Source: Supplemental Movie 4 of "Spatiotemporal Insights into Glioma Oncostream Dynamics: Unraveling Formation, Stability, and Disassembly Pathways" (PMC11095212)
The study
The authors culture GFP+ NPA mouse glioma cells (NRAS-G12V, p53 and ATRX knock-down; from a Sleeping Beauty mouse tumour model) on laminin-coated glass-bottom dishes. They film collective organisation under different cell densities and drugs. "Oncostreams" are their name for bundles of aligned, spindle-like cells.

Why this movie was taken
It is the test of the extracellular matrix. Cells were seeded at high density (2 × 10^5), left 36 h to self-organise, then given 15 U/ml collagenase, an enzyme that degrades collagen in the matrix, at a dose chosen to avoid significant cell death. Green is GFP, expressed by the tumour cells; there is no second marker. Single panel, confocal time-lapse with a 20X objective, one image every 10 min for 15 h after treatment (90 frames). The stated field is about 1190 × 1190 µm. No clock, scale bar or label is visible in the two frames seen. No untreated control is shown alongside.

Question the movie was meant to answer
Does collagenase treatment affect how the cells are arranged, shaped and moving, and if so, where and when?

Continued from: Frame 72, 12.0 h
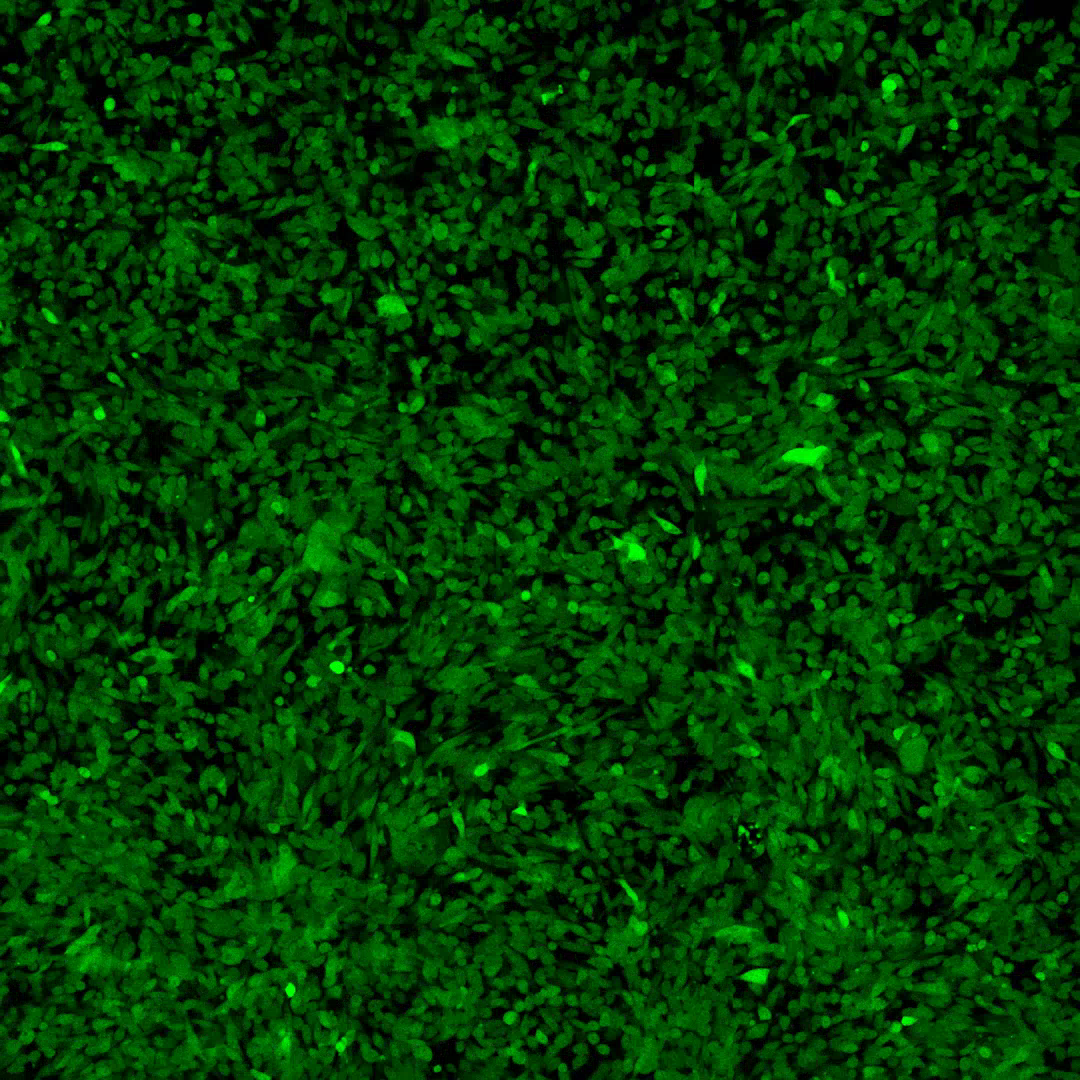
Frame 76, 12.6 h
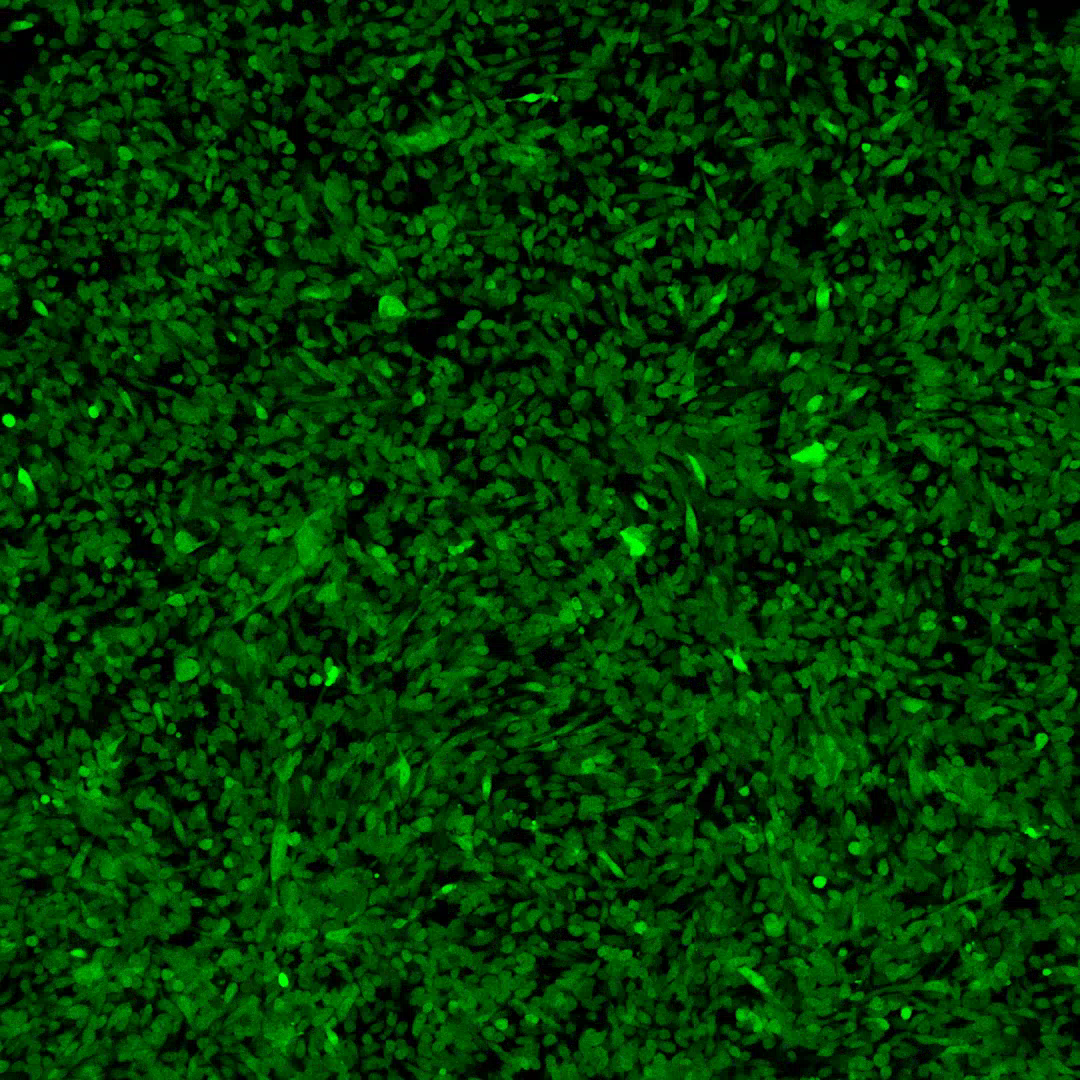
Gaps now open inside the lower oncostream arc while the upper cells keep exchanging places, so cohesion is failing where the cells had been best aligned. A hole forms in the arc's right part by about 12.1 h and persists. Only small groups of spindles remain, in the crown and, more clearly by 12.5 to 12.6 h, along the left limb; laminin grip and neighbour guidance probably persist in these remnants. Above, the angular cell compacts and a gap reopens beside it, but another gap, above the brightest cell near the central opening, appears at 12.1 h and closes by 12.5 h.

Polarity keeps renewing. Left of the central opening, two bright cells lengthen into spindles by 12.5 h while a thinner neighbour shortens. The left-hand giant cell draws out an oblique tail by 12.6 h, and its compact neighbour has elongated by 12.3 h, so that cell is alive and adherent.

The arc's fragment cluster shrinks after 12.1 h to a few bright bodies that are still there at 12.6 h. Gradual dispersal or engulfment by neighbours could explain this, and either fits isolated apoptosis.

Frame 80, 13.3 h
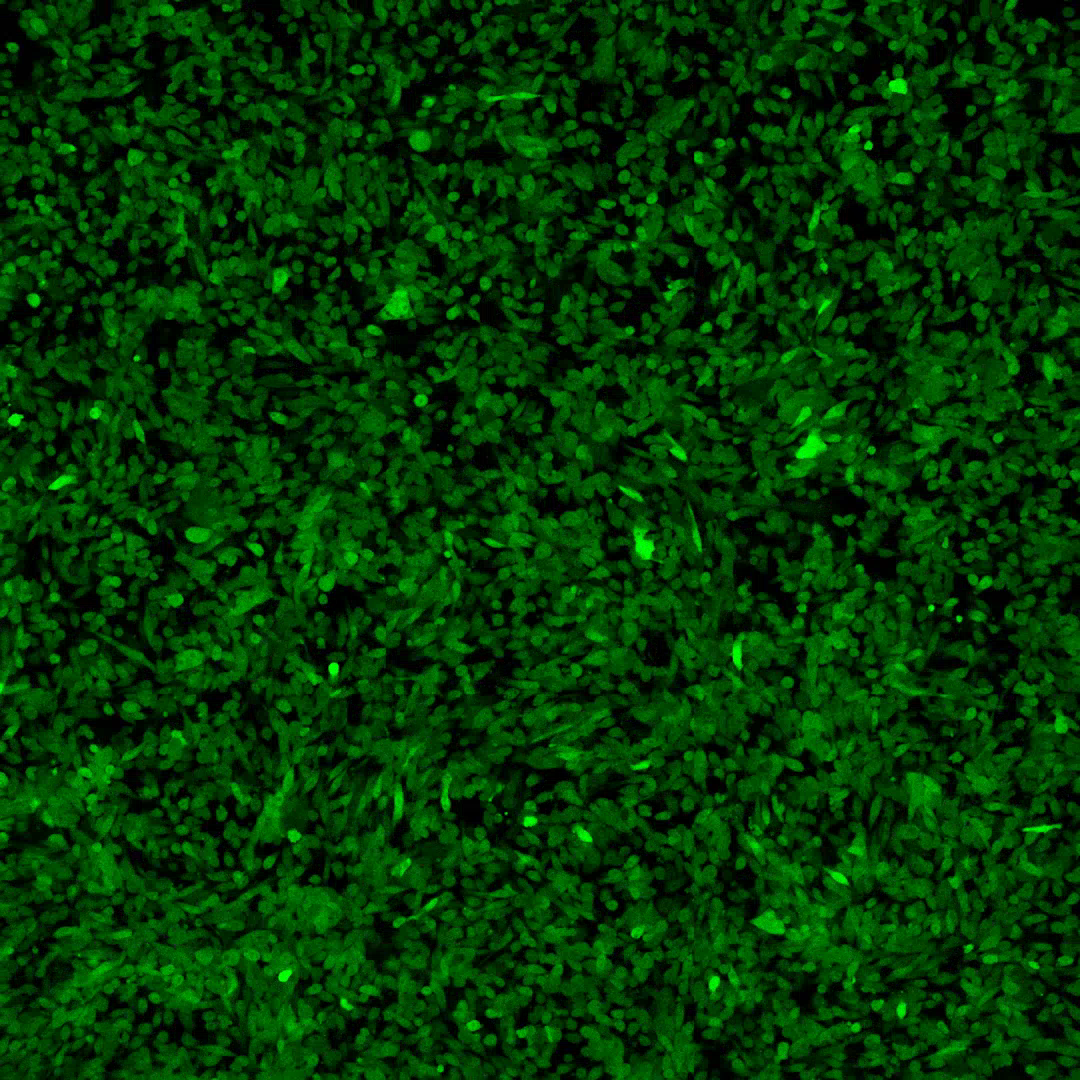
The glioma cells trade small gaps around the middle of the sheet, and spaces keep multiplying in what remains of the lower oncostream arc. A gap opens by 12.8 h beside the bright spindles next to the central opening; neighbours partly fill it by 13.3 h as more spaces appear farther right. Another gap opens by 13.3 h inside the arc's left limb, and only a small patch of spindles still shares an axis in the crown. This fits weakened cohesion with motility preserved, but ordinary cell turnover could also contribute.

Grip and contraction persist. The angular upper-middle cell re-spreads into a triangle by 13.0 h, reversing its compaction, so it had not detached. An oval cell beside the bright spindles lengthens into a thin spindle by 13.0 h and stays so, while the upper spindle shifts and shortens slightly. The left-hand giant cell loses its oblique tail and a gap appears below it by 13.1 h, consistent with tail release and actomyosin contraction.

Farther up, a ragged bright cell looks speckled from 12.8 h, perhaps damaged or partly out of focus.

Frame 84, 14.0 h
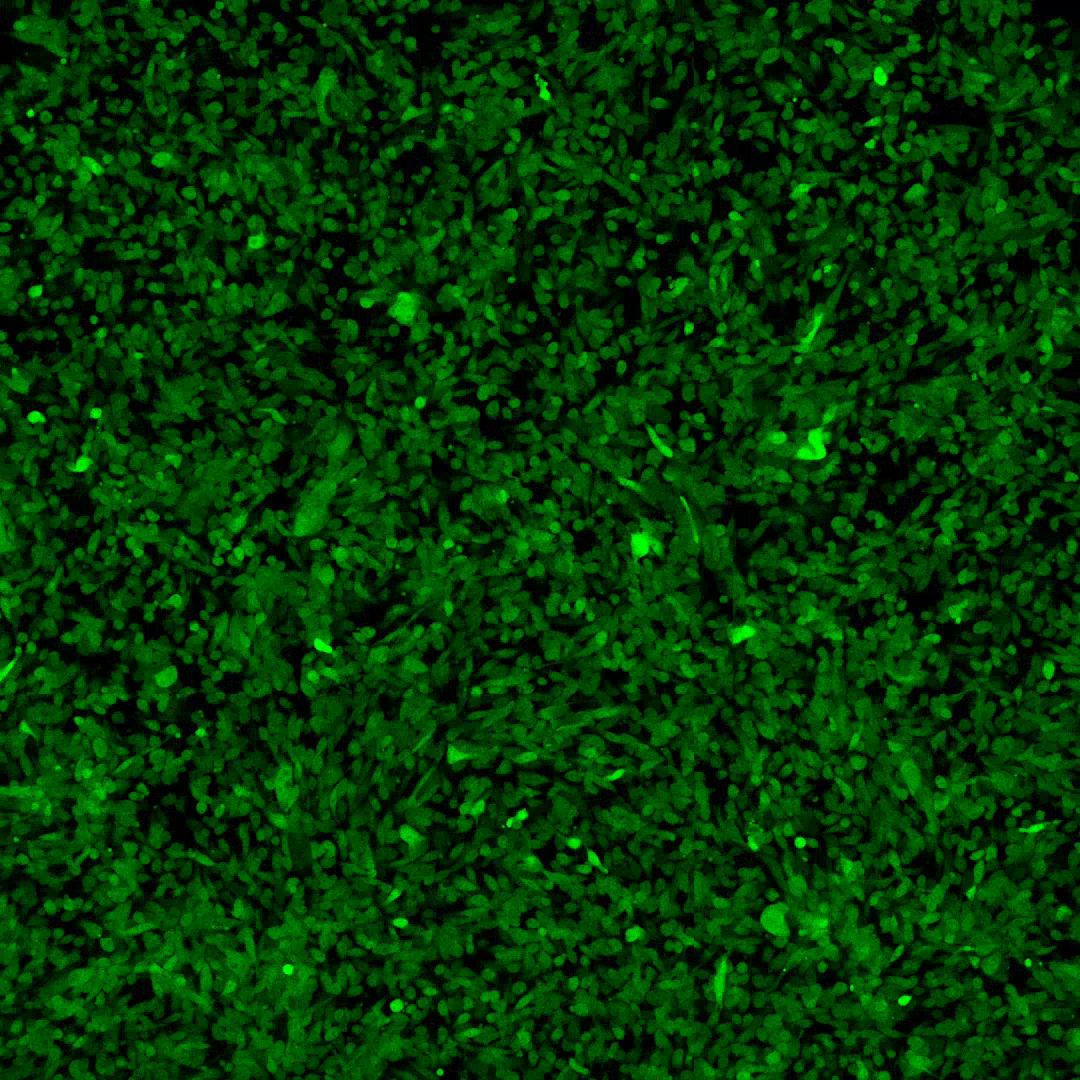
The glioma sheet keeps swapping its gaps rather than losing more cells. A space in the upper middle is largest at about 13.5 to 13.7 h and is mostly filled by 14.0 h, while another opens in the upper right by 13.8 h. Neighbours also fill the gap in the arc's left limb, and a small patch of aligned spindles is all that marks the old crown. Weakened cohesion with crawling on remaining laminin fits, though untreated cells may swap places too.

Individual cells still grip and contract. In the upper right, a bright cell lengthens into an oblique spindle from 13.7 h, and left of centre a large, ragged cell draws into a long, smooth-edged body, probably as actomyosin pulls in its weaker edges. Below the central opening, a crescent-shaped cell becomes compact and turns across its old axis by 13.8 h. A small bright cell above the left limb lengthens, bends, then shortens.

In the lower right, a wedge-shaped cell first spreads, then rounds on one side by 13.8 to 14.0 h while keeping a pointed corner, through early mitotic rounding or partial detachment.

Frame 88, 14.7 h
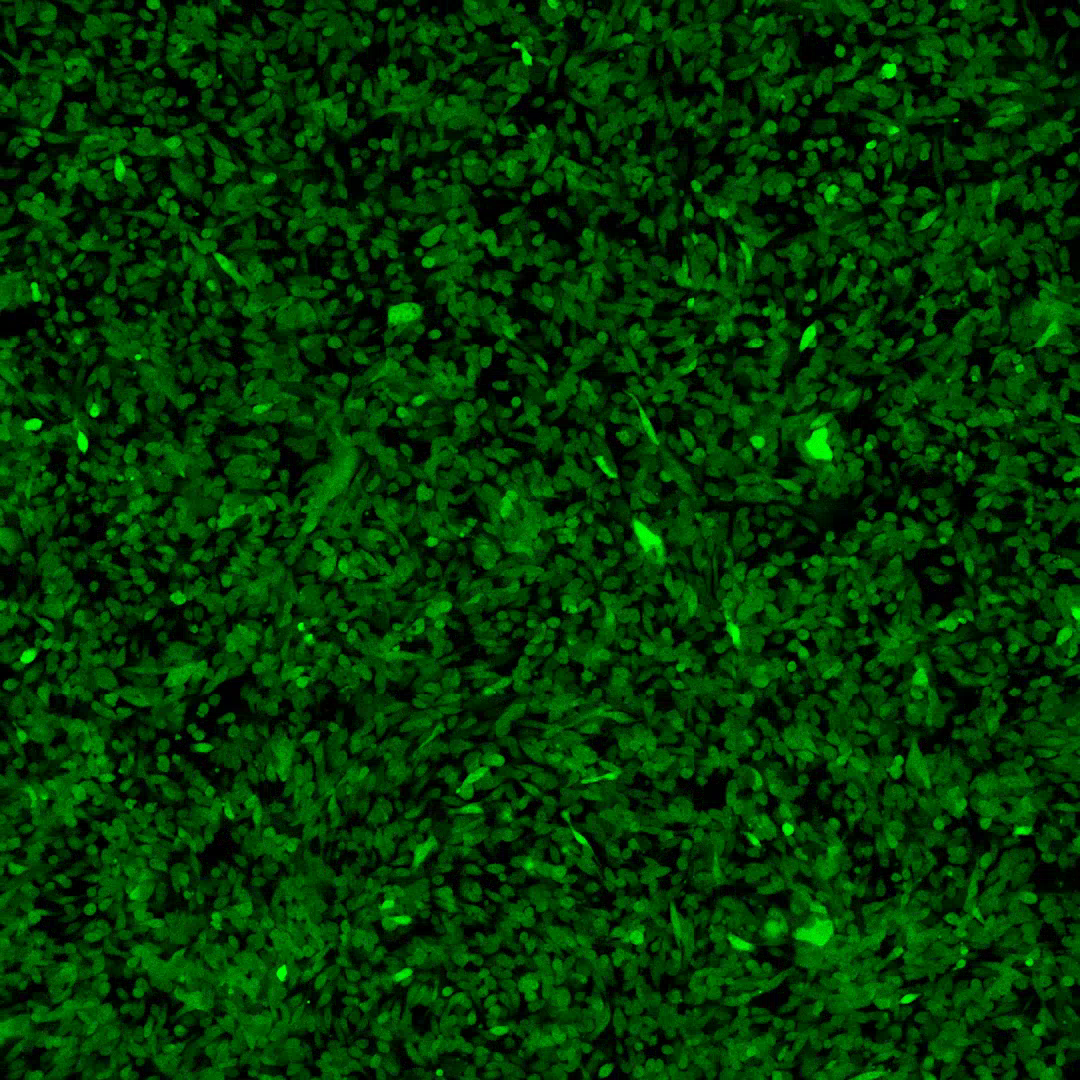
The glioma sheet is patchy throughout after nearly 15 h of collagenase: upper cells remain mostly short and separated, most cells in the lower half have become so too, and only a few spindles still share an axis in the old crown of the arc. A gap at the arc's upper left border is clear by 14.3 h, and another below the brightest cell by 14.5 h; both persist. In the upper right, a small group of long cells comes to share a steep axis, so local alignment remains possible. Reduced collagen grip, with laminin and neighbours supporting crawling, fits this, but these cells alone cannot show the cause.

Polarity keeps changing. The upper-right oblique spindle holds its length to 14.3 h, then is short by 14.5 h, probably through tail release and actomyosin contraction. Left of the central opening, the polygonal cell lengthens from 14.5 h, while the compact cell below the opening turns back to a steep axis.

The wedge-shaped lower-right cell rounds fully by about 14.2 h and then dims as its neighbour becomes compact and brighter; re-spreading or focus could explain this, and I cannot resolve division.

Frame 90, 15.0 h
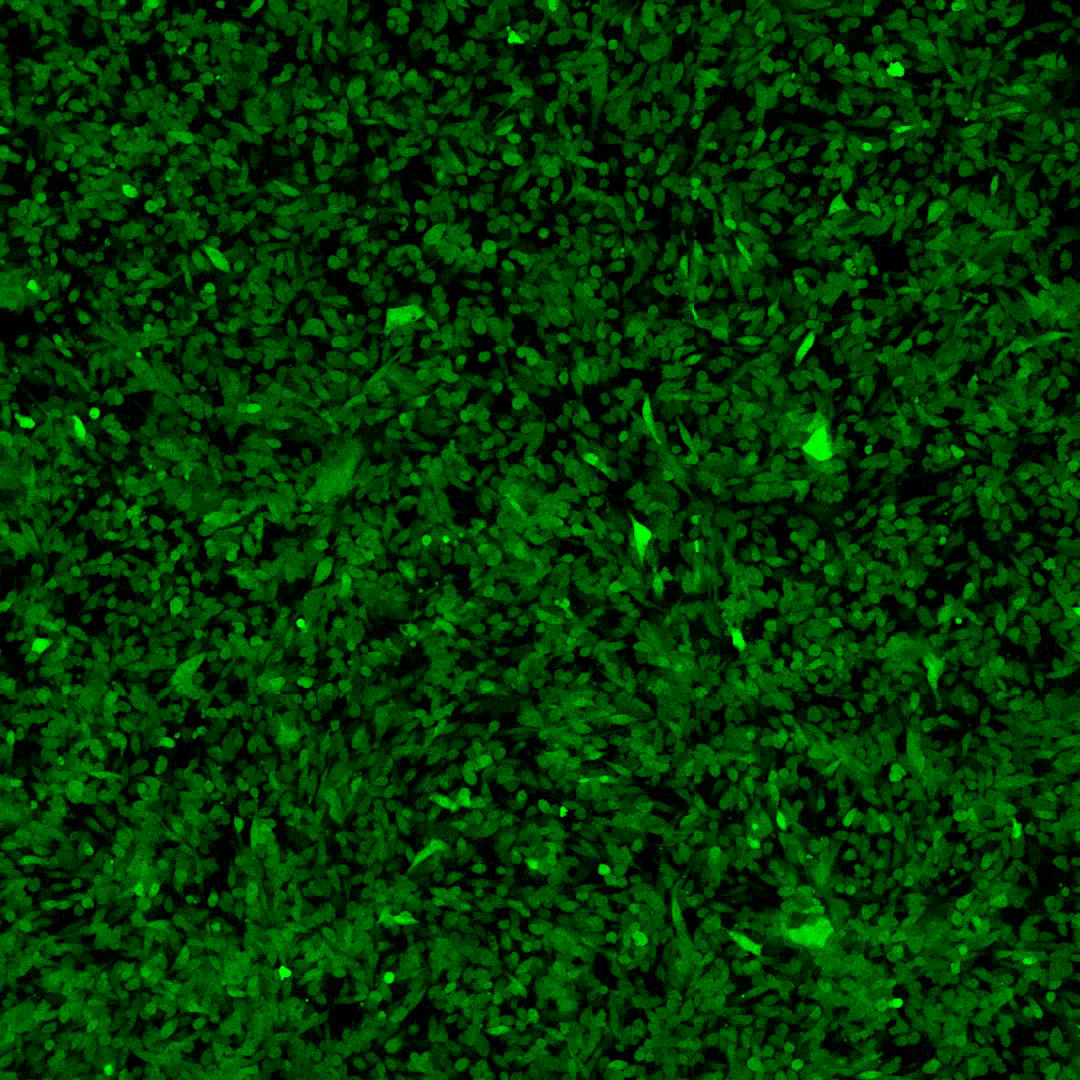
The glioma sheet ends the 15 h still attached and still remodelling: cells across the field are mostly short, separated and poorly aligned, with only a faint remnant of the lower arc.

Single cells show that grip and contraction persist. The left-hand giant cell loses its long tail by 14.8 h and stays broad and compact, probably through rear-anchor release and actomyosin pull. Just above it, a few cells stretch into thin spindles along a shared oblique axis. The bright polygonal cell left of the central opening pulls into three points at 14.8 h, then narrows to a kite shape, and the angular upper-middle cell draws in one edge between sharp corners. Small bright bodies left of the opening, present from 14.8 h, may be debris from a dying cell.

Overall, the upper cells lose alignment first, the lower arc follows, and motility is preserved. An untreated high-density culture from the same study instead becomes more aligned over 24 h, which supports collagenase as the cause, although that culture started sparser and is not an exact match.

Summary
These glioma cells form oncostreams when crowded spindle cells grip the matrix, pull with actomyosin and align with their neighbours. At 0 h, curved streams sweep through the lower half, while the upper part is less ordered. Alignment improves slightly to about 2 h, then fails from the top downward: the top has lost half its alignment by about 4 h, the middle by 5 to 6.5 h and the lower arc by about 7.5 h. By 12 h order is close to random, with small remnants in the arc. Cells shorten first: median length-to-width falls from 1.7 to 1.5 by about 8 h. Gaps keep growing, from 7% to 19% of the area, although the number of detectable cells does not fall, so cells draw in rather than leave. Bright cells crawl faster, about 15 µm/h at first and 29 µm/h at the end. The likely sequence is weakened matrix grip, cell shortening, then loss of the neighbour guidance that sustains alignment, with crawling probably supported by laminin.

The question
Largely yes. Arrangement and shape clearly change, from about 3 h at the top and 4 to 5 h in the arc (compare 2.0, 5.7, 8.4 and 12.0 h). Movement changes too: bright cells roughly double their speed, mostly by 7 h, while neighbouring cells' directions are uncorrelated throughout, so this is individual crawling rather than flow. Collagenase is the likely cause: an untreated high-density culture in the same study doubles its alignment over 24 h and its cells exchange places more slowly as streams form, and collagenase depleted oncostreams in NPA tumour explants (PMC9232499). That culture started sparser, and there are no pre-treatment frames here, so culture ageing is not fully excluded.

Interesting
1. The best-aligned arc loses order about three hours after the top. Well-aligned cells may brace one another, or matrix may differ locally. I am fairly sure of the order, unsure of the cause. Map alignment over time with and without collagenase, then stain collagen and laminin.

2. Some large, GFP-bright cells keep switching between spindle, polygon and compact shapes while their neighbours stay short. They may retain stronger laminin adhesion, though brightness makes them easier to notice. I am sure of the shape changes, but unsure that these cells are special. Track random cells and label focal adhesions, with and without laminin-integrin blockade.

3. The dim giant cell in the central opening narrows to a strip by 9.9 h, stretches sideways until about 12.3 h, and from about 13.3 h a similar dim body lies some 120 µm to the right. It may have crawled there beneath or between its neighbours, or this may be another flattened cell. I am sure of the narrowing, less sure of the identity. Nuclear and membrane markers with z-stacks would distinguish these.

